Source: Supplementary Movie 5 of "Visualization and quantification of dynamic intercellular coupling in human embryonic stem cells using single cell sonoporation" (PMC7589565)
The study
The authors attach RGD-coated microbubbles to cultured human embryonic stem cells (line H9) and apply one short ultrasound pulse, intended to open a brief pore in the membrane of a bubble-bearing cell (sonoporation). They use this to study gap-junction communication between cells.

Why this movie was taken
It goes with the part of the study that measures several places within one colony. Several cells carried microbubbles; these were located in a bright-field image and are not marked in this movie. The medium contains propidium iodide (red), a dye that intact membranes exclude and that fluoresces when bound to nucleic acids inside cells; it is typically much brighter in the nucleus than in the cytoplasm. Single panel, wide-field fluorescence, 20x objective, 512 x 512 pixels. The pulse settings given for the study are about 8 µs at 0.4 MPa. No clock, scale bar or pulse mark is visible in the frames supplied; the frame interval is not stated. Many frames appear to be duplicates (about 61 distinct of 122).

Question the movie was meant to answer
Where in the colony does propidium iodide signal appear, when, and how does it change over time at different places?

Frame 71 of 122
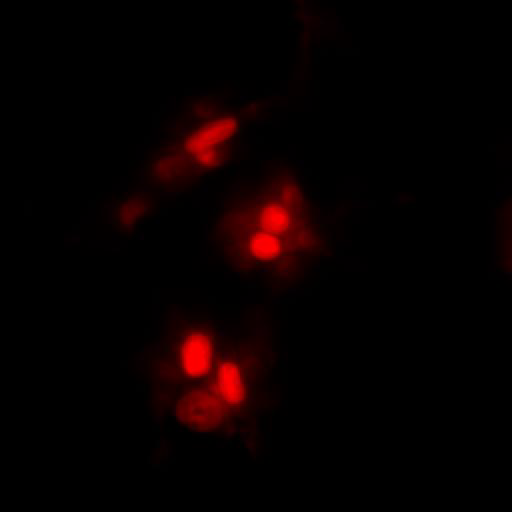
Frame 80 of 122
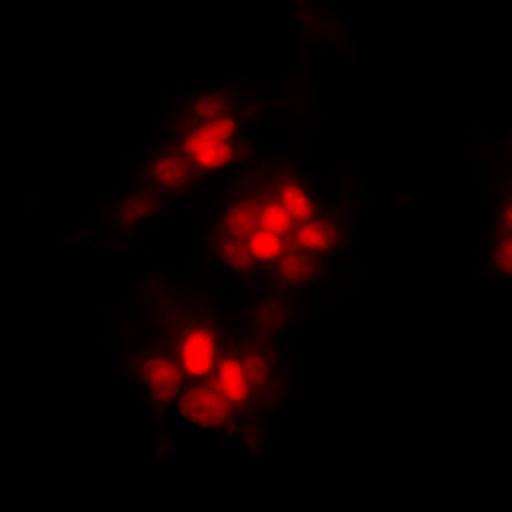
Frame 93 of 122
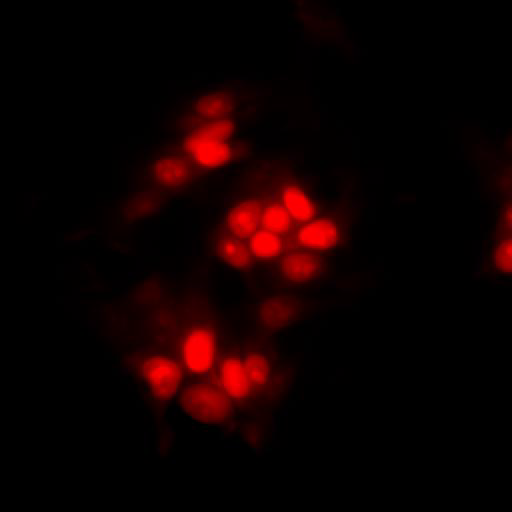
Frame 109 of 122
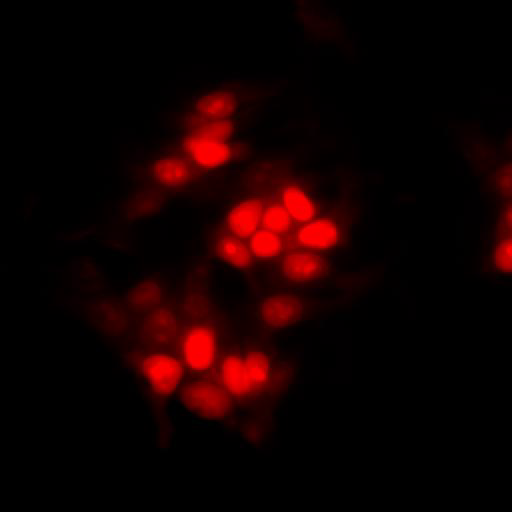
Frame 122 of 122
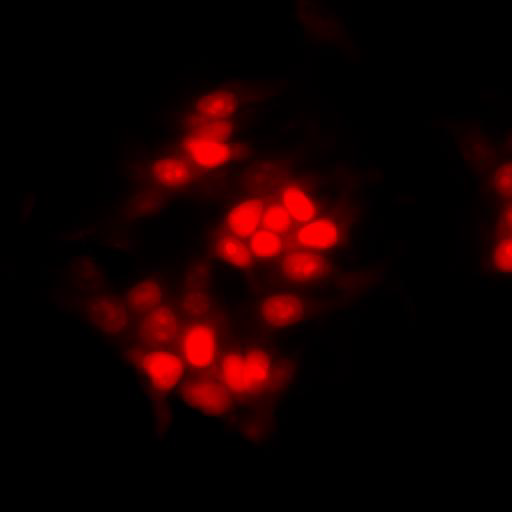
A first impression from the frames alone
A late-loading neighbour becomes brighter than the cell presumed to supply it. Frames show the elongated nucleus loading first and then staying nearly constant or dimming slightly, while the nucleus beneath it starts faint and ends brighter, reaching saturation. Established: passive junctional diffusion cannot raise free dye in a recipient above its donor at the same moment, but bound signal also depends on DNA amount and accessibility. Inference: either the recipient has more or more accessible binding sites, or it was porated itself with a slower or longer-lived leak, or the donor's free dye was briefly much higher. This pair is a useful test of the simple relay model.

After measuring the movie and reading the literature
Neighbour nucleus outshines the first dye-loaded nucleus
After a bubble lets a red DNA dye into one stem cell, a nucleus beside it lights up seconds later and ends at least one and a half times brighter at its centre, but the gap shrinks to about 1.2-fold or more when the whole nuclei are compared, so differences in DNA and shape may explain it without dye flowing uphill.

At the upper-left site one elongated nucleus takes up propidium iodide first, and the nucleus beneath it overtakes it. In this one pair the observation holds. The elongated nucleus reaches 170 grey levels within about three frames and stays at 160-170 in its middle. The nucleus beneath reads 0 when dye first appears, passes the donor's middle at frame 74, before it clips, and ends at 243. The measuring area lies outside the donor's outline.

The size of the effect depends on the measure. Core brightness differs by at least 1.5-fold. Integrated over the nucleus the difference is about 1.2-fold, a lower limit because of clipping, and the other two neighbours stay below the donor (91k and 74k against 131k). So 1 of 3 neighbours exceeds it by that measure. At the lower site, 3 of 3 later neighbours end brighter than the large round first-loaded nucleus, whose own history had to be tracked because it moves. The other movies cannot test rank: donors clip in Movies 1, 3 and 4, and Movie 2 was not quantified. The paper's Figs 4 and 5 show no reversal in three recipients.

The two tests that would decide the cause, a DNA stain and a gap-junction blocker, are missing. What can be measured favours an ordinary reading. Among five first-loaded nuclei, the broader the nucleus the dimmer it is, while integrated signal varies only about 1.4-fold (masks imperfect, two partly clipped). Brightness per pixel then reports how DNA is stacked, not how much free dye is present. Two results go against a simple rule: area does not predict end brightness among eleven later neighbours, and the donor dims by 11-26% depending on the region, while a site 3 nucleus does not dim over frames 66-80.

Direct opening of the second cell remains possible. Fig 6A shows one bubble at this site and none visible on the late nucleus, and the filling is gradual, but it is among the earliest late risers.

The paper shows the field, lists two permeabilities and assumes recipients stay below a constant donor; it recognises that nuclear signal depends on nucleic acid. Nine searches found no report of a reversal. A separate lead is that total signal rises about threefold at 3 of 3 sites after loading, echoed in Fig 5C; continued entry is one reading, brightening on DNA another. Overall: a real measurement, probably ordinary, useful as a caution against reading nuclear brightness as concentration.

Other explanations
1. Direct opening of the cell beneath by the same bubble, with slow or long entry (about 25%). Test needed: high-resolution bubble map and blocker; not available. For: among the earliest late risers (half-maximum f70, against f68 for the earliest at site 3 and f73-85 for most other near neighbours). Against: 0 at f63 and a gradual rise, while the site 1, site 2 and site 3 first-loaded nuclei reach their level by f64-65; no second bubble seen in low-resolution Fig 6A; about 24 um from the bubble, farther than the slower left nucleus at about 14 um.
2. Donor reading lowered by shape, focus or bleaching (about 10% as main cause). For: donor dims; site 3 nuclei visibly move. Against: general bleaching is unlikely, since the tracked oblong first-loaded nucleus at site 3 stays 240-244 over f66-80 while the elongated one falls 201 to 188; the reversal is larger than the loss.
3. Overlap, clipping or display scaling (about 5%): ROI outside the donor outline, crossing before clipping, and a monotone display curve cannot reverse rank.
4. Uphill transfer of free dye (under 5%): nothing requires it.

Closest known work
Nearest: PMC7589565 (source, opened). Same cells and movie; already says nuclear PI is stronger because of nucleic acid and treats the donor as constant. Left as new: the measured reversal of core brightness in one pair, and its shrinking to about 1.2-fold or more in integrated signal.
PMC5861730 (opened, selected passages): propidium fluorescence is greatly enhanced on polynucleotide binding and transport largely follows the pulse; electropermeabilised cells, no cell-to-cell relay.
PMC3986259 (opened, selected passages): PI enters through mutant Cx40 hemichannels in divalent-free medium, wild type not above control; an alternative route only.
PMC5832802, PMC12663178, PMC8780975 (search abstracts only, not opened): sonoporation uptake; no donor-recipient ranking in the text shown.
Nine searches of open titles and abstracts found no report of this reversal.

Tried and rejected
Corrected from the first version: site 3 fixed boxes gave a false rise (86 to 172) because nuclei move; the statement that all three site 1 neighbours exceed the donor holds only for core brightness; integrated 207k for the late nucleus included overlap and is replaced by 157k.
Rejected: area test with watershed masks (Spearman 0.10), because the round nucleus got a 49 px mask; site 3 ellipses of a check, misplaced; brightest-box tracking, which jumped to the neighbour; template tracking at site 3 after f90; NMF unmixing; profile integral after f74; permeability from nuclear ROIs. Faint signal in frames 1-62 fades to zero before loading.

